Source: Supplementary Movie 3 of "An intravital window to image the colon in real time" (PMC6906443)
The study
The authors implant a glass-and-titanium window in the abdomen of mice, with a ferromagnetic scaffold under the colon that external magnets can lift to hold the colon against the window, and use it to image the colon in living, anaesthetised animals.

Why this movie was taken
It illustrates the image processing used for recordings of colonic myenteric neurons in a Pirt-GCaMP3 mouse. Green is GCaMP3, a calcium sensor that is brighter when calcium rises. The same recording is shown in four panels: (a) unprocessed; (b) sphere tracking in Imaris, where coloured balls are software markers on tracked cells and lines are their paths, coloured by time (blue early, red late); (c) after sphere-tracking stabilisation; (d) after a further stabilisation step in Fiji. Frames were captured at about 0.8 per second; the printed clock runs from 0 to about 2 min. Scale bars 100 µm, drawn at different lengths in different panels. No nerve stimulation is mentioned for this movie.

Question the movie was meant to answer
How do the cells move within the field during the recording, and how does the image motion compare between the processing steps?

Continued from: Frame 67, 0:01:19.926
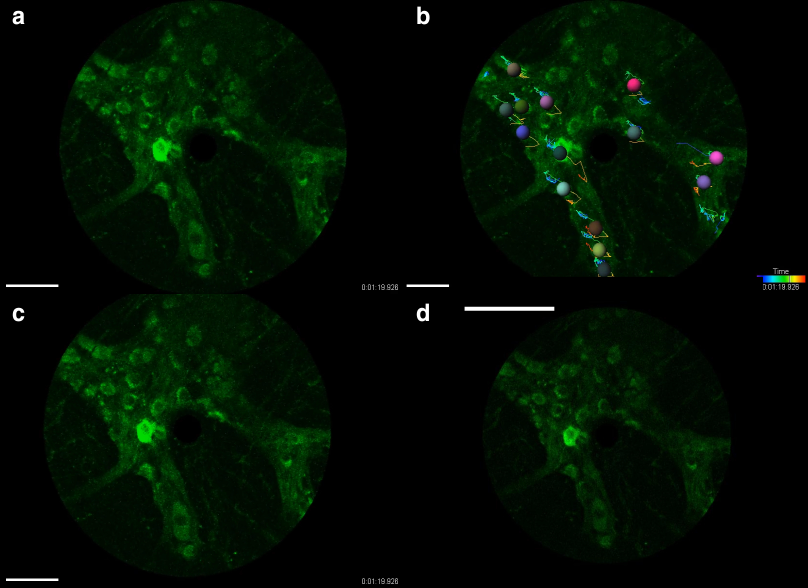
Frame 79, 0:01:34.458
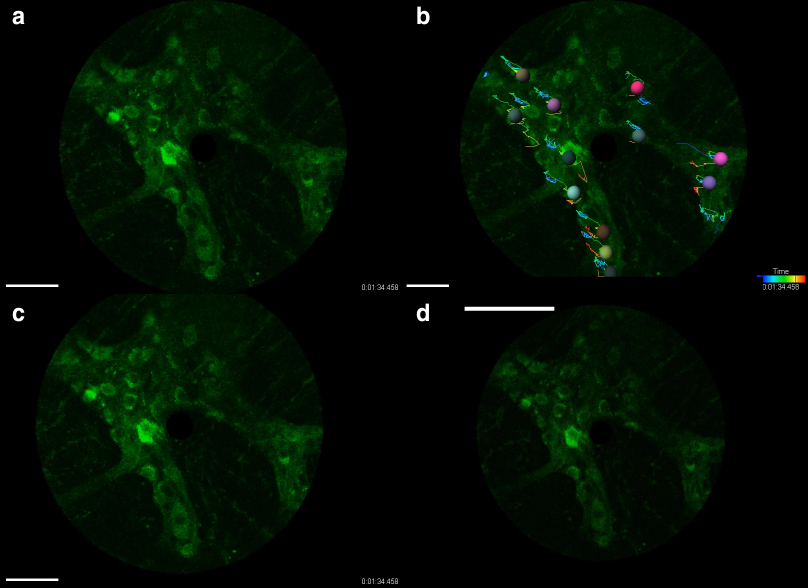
A third neuron, at the ganglion's left edge, is now taking up calcium. Its GCaMP3 signal rises from a dim profile near its neighbours' level to a compact bright one between about 1:27 and 1:30, peaks near 1:32 to 1:33, and is still high at the end. Neighbouring rings stay similar, so a burst of firing is more likely than refocusing. The root neuron is meanwhile recovering slowly. Their rises lie roughly 10 s apart, too long for one direct fast synaptic step; slower transmission or independent activity could explain it.

At 1:21 cells around the dark spot, including the elongated one, brighten in a single frame, only within a band across the middle of the view. Simultaneous appearance of other cells there favours a depth dip shorter than one scan over firing.

The gut wall carries the left ganglion and strand roughly 15 to 20 µm toward the right-hand strand and along their length, mostly late; right-hand cells move about half as far, again suggesting local compression.

At 1:27 only the Fiji panel shows crisp far-edge neurons, one very bright, as in a depth excursion. My omitted-frame explanation is therefore weakened: the panels sample different moments. Two left-edge markers are lost by the end, a tracking failure.

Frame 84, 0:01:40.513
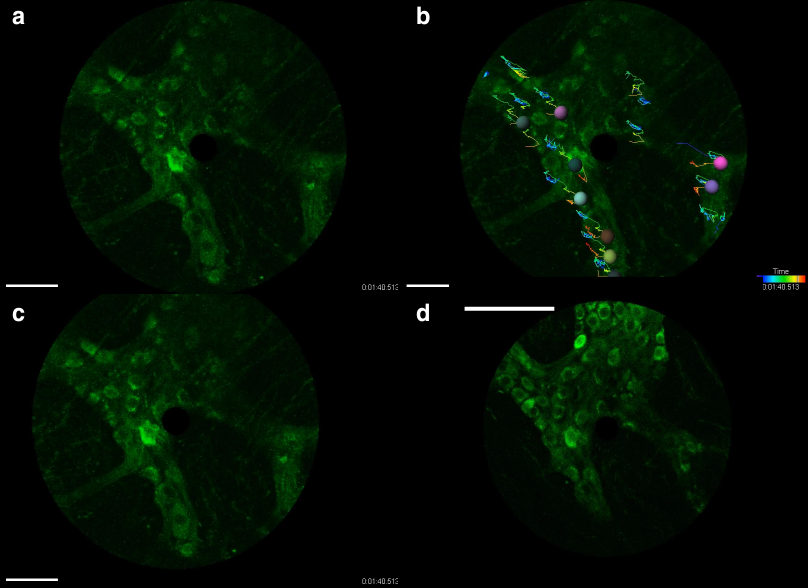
The left-edge neuron is now clearing calcium. Its compact bright profile dims in the first 1.2 s and falls close to its neighbours by about 1:37, while surrounding rings change little, so pumps and exchangers probably act quickly after a short burst. The root neuron stays strongly bright, which fits a larger calcium load or continued firing. Its bright area shrinks late, but the side branch sharpens as rings in the right-hand strand soften, so some of that loss is refocusing.

The gut wall keeps carrying the plexus toward the right-hand strand and along its length. The left ganglion moves roughly 15 to 20 µm, the left-hand strand's far part less, and right-hand cells about half as far, supporting uneven strain. Markers lost in the ganglion's right part mark tracking failure.

At 1:40 only the Fiji panel again shows the deeper or shallower far-edge level, with one very bright neuron as at 1:27. The panels are evidently not frame-matched, and two glimpses cannot show whether that neuron is firing or simply rich in sensor.

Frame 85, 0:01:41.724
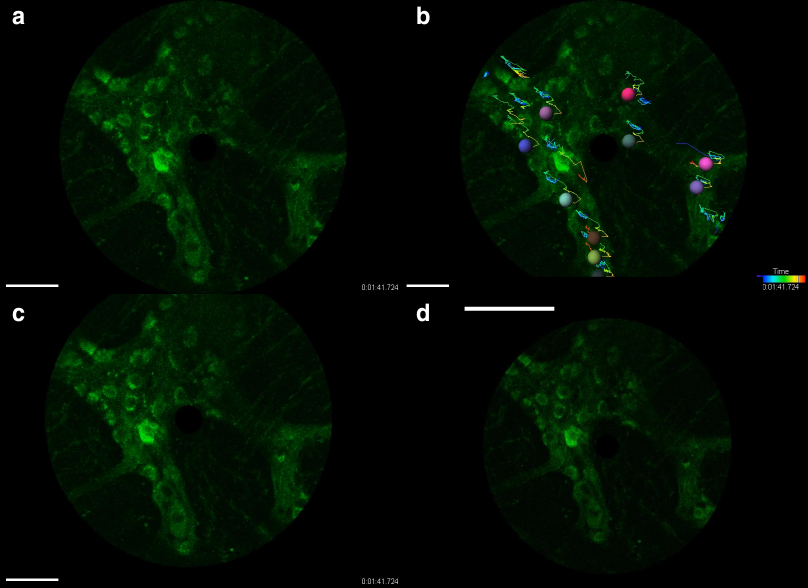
The gut wall has snapped back sideways, carrying the whole plexus about 28 µm, or one cell body's width, away from the right-hand strand within a single 1.2 s interval. This is by far the fastest lateral movement so far, and it undoes most of the sideways drift built up since about 1:20, but not the part along the strands. Neurons in the ganglion and both strands travel almost equal distances, so this is carriage of an intact sheet. The local compression inferred earlier is therefore not a constant feature of the motion. Elastic recoil, a breath or muscle relaxation could each explain so quick a step.

The root neuron stays strongly bright, consistent with calcium still raised, and the left-edge neuron shows no second rise. The side branch softens slightly while some ganglion rings sharpen, suggesting a small change in depth or tilt.

Sphere-tracking absorbs the step well. The Fiji panel loses its far-edge neurons, including the very bright one, so its excursion was also brief. Its field outline leaps along the strands while its neurons stay in place, so it is correcting a movement that the unprocessed view does not show at this moment. Returning right-hand ganglion markers reflect recovered tracking.

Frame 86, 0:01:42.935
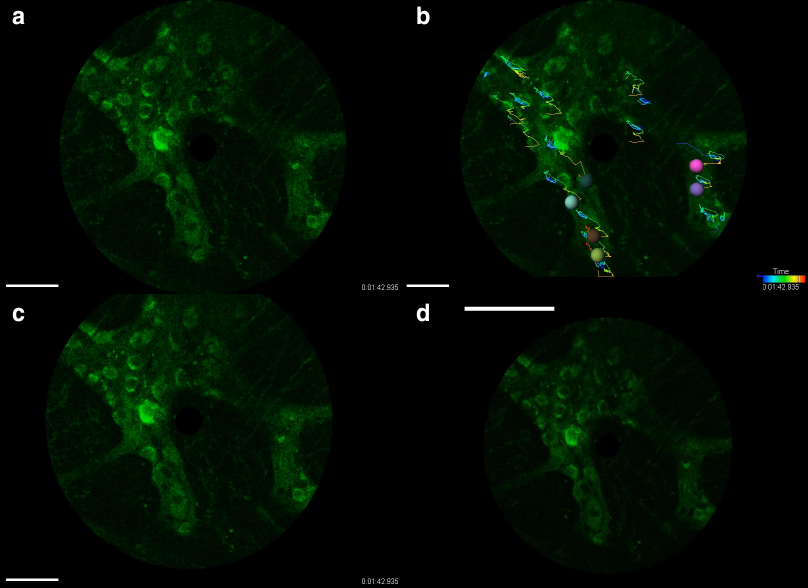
The gut wall has snapped back along the strands, carrying the plexus roughly 40 µm toward its ganglion end within 1.2 s, far faster than the slow drift it reverses. The ganglion and both strands move almost equally, so an intact sheet is being carried. The jump is nearly twice the lengthwise drift since about 1:20, so it releases displacement built up over a longer time and leaves the plexus near its lengthwise position at the start. Muscle relaxation or elastic recoil could do this, though a body movement is possible.

The root neuron remains bright and its neighbours show no clear transient, so nothing links the jump to new firing in these cells. The ring-shaped cell in the right-hand strand has been carried in from the field edge.

The markers fail here: most ganglion ones vanish, while several on the strands stay nearly in place and land on other cells. Sphere-tracking therefore leaves almost all of the jump uncorrected. The Fiji panel made this leap one frame earlier with its neurons held, so it runs ahead in time, but it does correct the movement.

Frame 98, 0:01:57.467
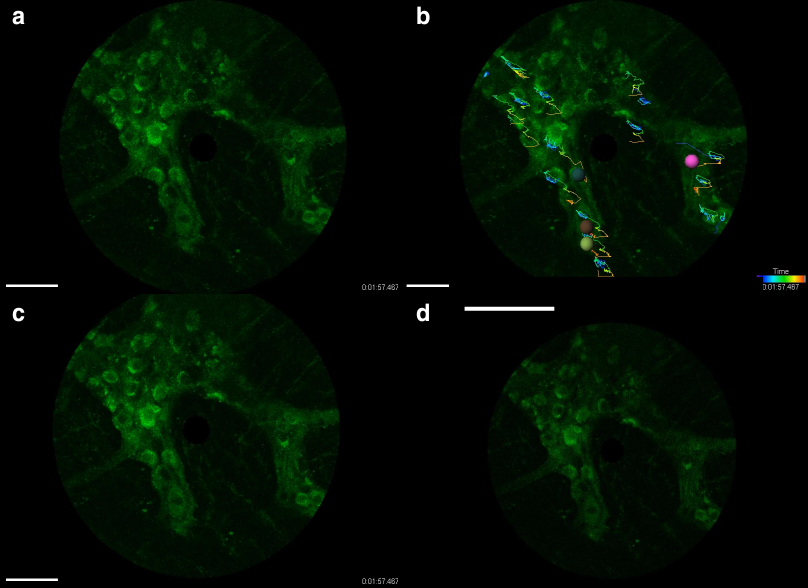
The root neuron of the left-hand strand is finally clearing calcium. Its nearly solid bright body fades gradually over about 14 s to a moderate GCaMP3 ring, while neighbouring ganglion rings stay clear and equally bright, so a real calcium fall is likelier than focus loss. Decline since the rise near 1:18 has taken almost 40 s, far longer than after its first transient, so calcium entry probably tapered off slowly instead of ending with one burst. Slow synaptic depolarisations in enteric neurons can last up to 100 s (PMC9232139), but nothing here identifies one.

The gut wall resumes its slow drift, fairly steadily. The ganglion and left-hand strand move roughly 15 to 25 µm toward the ganglion end and away from the right-hand strand. Right-hand cells move about 12 µm, so uneven strain returns. A slight refocus brings out the elongated cell beside the dark spot.

The Fiji panel alone shows brief, partial far-edge views at about 1:48 and 1:55. With 1:40, these lie roughly 7 s apart, which could be undersampled breathing, although the bright cell differs in position. The Fiji version holds the neurons. Sphere-tracking still steadies the root neuron fairly well, but the right-hand strand slides by about 11 µm, almost as far as in the unprocessed view.

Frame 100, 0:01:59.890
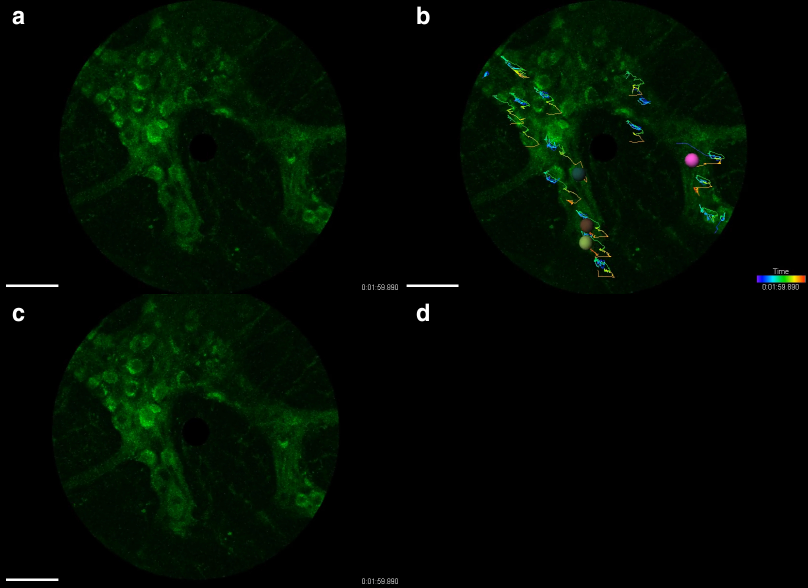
The plexus ends the recording quiet, with no new GCaMP3 transient in these last 2.4 s. The root neuron of the left-hand strand is still fading slightly. It remains a moderate ring, clearly brighter than its neighbours as it was before its second rise, so its calcium is probably close to baseline, though the recording stops too early to show whether it settles fully.

The gut wall continues its slow drift, carrying the ganglion and both strands only a few micrometres toward the ganglion end. They move by similar amounts, too little to test for strain. Rings and nuclei remain about as clear, so no depth excursion occurs. Sphere-tracking holds the neurons in place, although only a few markers remain.

The Fiji panel runs out one frame early, which fits a frame dropped earlier and its running slightly ahead. That offset alone does not explain far-edge views seen only there, so the roughly 7 s spacing I linked to breathing remains tentative.

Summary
The myenteric plexus is a network of neurons within the colon's muscular wall, so it moves whenever the wall moves. GCaMP3 reports calcium in these neurons, which rises when they fire. Slow drifts carried the plexus tens of micrometres. Brief depth excursions near 0:16 and 0:22, and partial ones at 1:04 and 1:21, changed which neurons were in the optical section; the Fiji panel alone shows others, at 0:47, 1:27, 1:40, 1:48 and 1:55. At 1:41–1:43 the wall snapped back, about 28 µm sideways and then about 40 µm along the strands. Breathing is a plausible source of the excursions: in the authors' vessel recording through the same window with the scaffold active (Supplementary Movie 1), short movements recur about every 2 s with stillness between. Muscle tone and elastic recoil could drive the drift; none was measured here.

Against this motion, few neurons showed convincing calcium transients. The left-hand strand's root neuron and its neighbour brightened together at about 0:34–0:35. The neighbour faded within seconds, and the root neuron recovered by about 0:50. The root neuron rose again at about 1:16–1:19 and then declined slowly until the end. A left-edge neuron rose from about 1:28 and recovered by 1:37. Three neurons at the other focal level were probably also active at 0:47. Bursts of firing are the likely cause. The plexus ended quiet.

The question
The movie answers this partly. Neurons mostly move together as passengers of the wall, with uneven strain between strands at times (compare 0:00, 0:20 and 1:34). Sphere-tracking works well for the left-hand cells on slow drift: at 1:34 the root neuron lies roughly 45 µm from its starting place unprocessed, but only about 12 µm after correction. It does so at the expense of the right-hand strand, which lies about 17 µm from its start unprocessed and about 40 µm after correction, because one shift cannot fit a sheet that deforms. It also fails at the 1:43 jump, when markers are lost: about 40 µm of displacement remains for the root neuron at 1:59, more than in the unprocessed view. The Fiji step is clearly better. It holds the root neuron within roughly 15 µm throughout, including across the jump, and the right-hand strand within about 25 µm. Its frames are not matched in time, however, and its panel is blank at 1:59. Neither step restores lost focal planes. Inconsistent scale bars make distances approximate. Other work on the living mouse myenteric plexus likewise found that corrections allowing changes of shape did better than simple shifts (PMC3543396).

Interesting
The root neuron's calcium rose twice, about 40 s apart and at similar speed, but recovered in about 10 s the first time and in about 40 s the second. This could reflect prolonged bursts, slow synaptic input or slow calcium clearance. I am fairly confident of the rises and the difference in decay, but not of their cause or any rhythm. Longer, faster volumetric imaging, with synaptic or sodium-channel blockers, would test this.

Two adjacent neurons brightened together at about 0:35, yet the partner recovered sooner and responded at most slightly to the second event. They may share input that is only sometimes effective, or the pairing may be coincidence. Confidence in a connection is low. Fast imaging while stimulating one cell, ideally with paired recording, could test it.

Left-hand neurons moved up to about twice as far as right-hand ones during slow drifts, mainly after about 1:20, while the fast snaps carried the sheet as a unit. Local muscle contraction or anchoring to the scaffold could strain the plexus unevenly. Confidence is moderate for uneven motion and low for its cause. Volumetric tracking with muscle-calcium and breathing records, before and after muscle relaxation, would separate these.

